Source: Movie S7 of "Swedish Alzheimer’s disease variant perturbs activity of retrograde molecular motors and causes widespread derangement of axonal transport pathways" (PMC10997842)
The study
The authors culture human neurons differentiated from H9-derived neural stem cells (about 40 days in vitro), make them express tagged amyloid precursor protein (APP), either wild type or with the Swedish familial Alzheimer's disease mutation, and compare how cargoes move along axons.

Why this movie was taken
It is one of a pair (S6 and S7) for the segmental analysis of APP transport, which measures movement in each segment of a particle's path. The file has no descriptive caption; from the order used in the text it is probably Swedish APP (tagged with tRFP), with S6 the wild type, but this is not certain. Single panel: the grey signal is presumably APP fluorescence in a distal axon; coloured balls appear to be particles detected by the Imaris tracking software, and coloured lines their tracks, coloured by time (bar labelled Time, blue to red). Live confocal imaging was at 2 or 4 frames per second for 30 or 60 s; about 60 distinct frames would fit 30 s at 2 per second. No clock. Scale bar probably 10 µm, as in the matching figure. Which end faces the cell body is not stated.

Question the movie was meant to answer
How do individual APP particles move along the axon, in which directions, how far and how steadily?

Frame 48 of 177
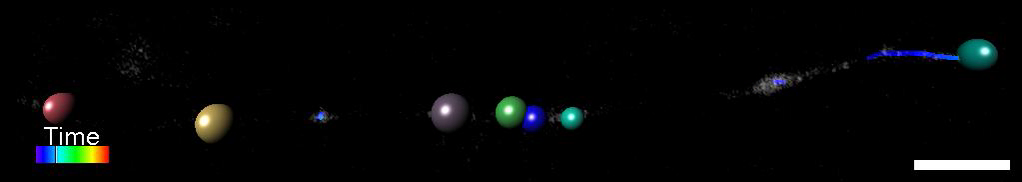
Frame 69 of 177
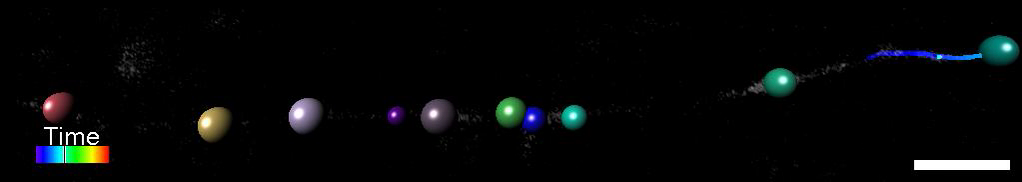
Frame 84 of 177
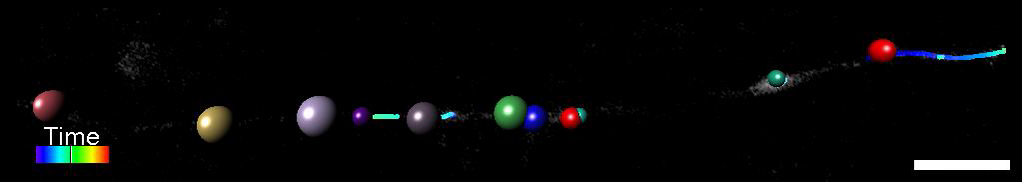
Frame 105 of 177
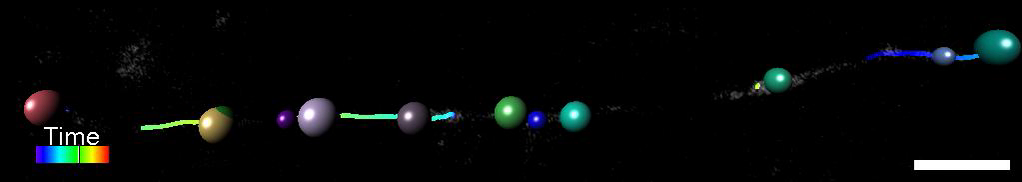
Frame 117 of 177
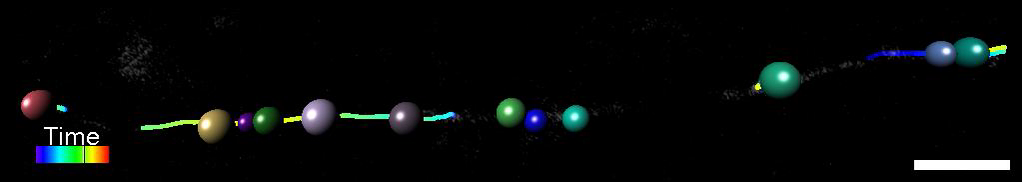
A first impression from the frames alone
After a quiet first third, five carriers change state in both directions within a few seconds. Seen: until about frame 61 (roughly 10 s of a 30 s movie) every carrier here only jitters. A parked carrier then jerks by about 1.3 µm and the follower starts creeping (frames 61-69). The second runner appears and departs (69-84), the outermost carrier starts to creep (about 76-84), and the third runner is already moving by frame 91. They move in opposite directions while other parked carriers hold still, so sample drift does not explain it. The earlier notes treat each start separately. Inference: a shared trigger, such as a calcium or electrical event, a local mechanical disturbance or a change in adaptor phosphorylation, could release tethers or activate motors of both polarities. With so few carriers, chance clustering or new arrivals from outside the focal plane remain plausible.

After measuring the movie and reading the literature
Clustered cargo restarts: real moves, unproven shared trigger
In one human axon three of seven parked APP cargoes began to move within about three seconds and two faint new ones came into view, but clustering this tight is within what chance gives in my tests, so a common trigger is not shown.

A shared trigger is not supported: the needed tests (many axons, a calcium reporter, silencing) cannot be run here, and the clustering test that could be run came out at chance.

The first reader saw a quiet axon half come alive, with five APP carriers changing state within seconds. I checked this in the overlay movie and in Movie S5, the unannotated recording of the same axon.

Three of seven parked carriers really moved. One near 33 µm, steady to 0.06 µm for ten seconds, shifted 1.5 µm towards the cell-body side from 10.5 s and returned by about 14 s. The bright follower near 47 µm left at 11 s, crept 3.5 µm the same way and reversed at about 20 s. The outermost began to creep at 12.5-14 s. Four others stayed put, so the stage did not drift.

The other two 'starts' are first sightings of faint runners at 11.5 and 14-14.5 s. One lies beside the follower's swelling; the other appears, already moving, at the edge of a dark stretch of axon. Without them, every parked carrier went first towards the cell body, so release in both directions is weakly founded.

A complication precedes the burst. Haze, most of the shaft and empty background brighten at 8.5-10 s. A similar rise begins then in S4, another axon under another laser, and S6 has a one-image flash, though S8 does not step. Its cause is unknown. It cannot push bright carriers by microns, but may help faint ones become detectable.

Is the cluster more than chance? Automatic tracks shuffled in time give p=0.40 here, and 0.28 and 0.96 in two other axons; the method finds all three parked movers but has few tracks and low power. Hand-listed events give 0.09-0.14. Against my reading, the three parked carriers alone give 0.03, uncorrected for choosing them afterwards, two started half a second apart, and a runner on the right slowed just before.

The simplest account is ordinary independent stop-go motion plus two newcomers. Pauses escaped by stochastic motor force are described in the nearest paper opened (PMC12937800). The source paper pools stationary shares, pauses and reversals and, in the parts seen, does not ask whether neighbours act together. What is seen is three moves in one axon; independence, trigger and mechanism are all untested.

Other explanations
(a) Illumination, focus or processing change: about 40% as a contributor to the two 'appearances', under 5% as cause of the moves. FOR: field-wide brightening just before. In S7 off-axon haze rises from 4.1 to 7.8, parts of the axon shaft rise 1.7- to 3-fold, empty background 0.07 to 0.13, change points mostly at images 17-20; in raw S5 the steps are at images 17-19, whole field 34.5 to 40. S4 (other axon, other laser) rises from images 16-18; S6 has a one-image flash at image 17. AGAINST: one shaft region (x 800-845) and one haze patch show no clear step or another time; S8 does not step then; brightening cannot shift bright spots 1.4-3.5 µm while neighbours stay. Its cause is unknown.
(b) Local mechanical event or microtubule sliding, about 8%. FOR: parked carriers all first move leftward, two nearly together. AGAINST: tan, green, blue and teal do not shift; lavender returns while mauve continues.
(c) Calcium, electrical or adaptor signal, about 5%. FOR: could act on several cargoes. AGAINST: no reporter, staggered starts, 4 of 7 do not respond, no repeat.
(d) Lavender's jerk as one bright particle moving inside a swelling or an overlapping passer-by, about 15%: a diffuse spot becomes compact, shifts and returns.
(e) Sample drift: excluded.

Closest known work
Opened: PMC10997842 (source): same recording, pooled pause and reversal rates; no between-particle timing. Nearest opened outside paper: PMC12937800 (passages): vesicles alternate runs and pauses, escaping pauses by stochastic motor forces against local obstacles; same stop-go behaviour, other cells and cargo; the passages read have no synchrony test. Abstract opening only: PMC10662051 (purified dynein and kinesin-3 give runs, pauses and reversals without regulators), PMC7873188 (pauses at microtubule ends), PMC6128875 (network maturation alters axonal transport). Six searches showed no report of second-scale synchronous APP restarts. What is left as new: only the near-coincidence itself, which is not distinguished from chance.

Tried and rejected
Sample drift (4 parked carriers fixed). Tracking-overlay artefact for the main moves (seen in raw S5). Brightness or focus step as the cause of motion (rejected for bright spots; kept as confound for dim first sightings). Clustering beyond chance: scan p=0.09-0.14, time-shuffled tracks p=0.40, 0.28, 0.96 in S5, S4, S8 (only 9, 5 and 3 tracks). Earlier path for runner 3 (dark stretch, cannot tell). Fitted spot width as focus measure: too noisy for most carriers.

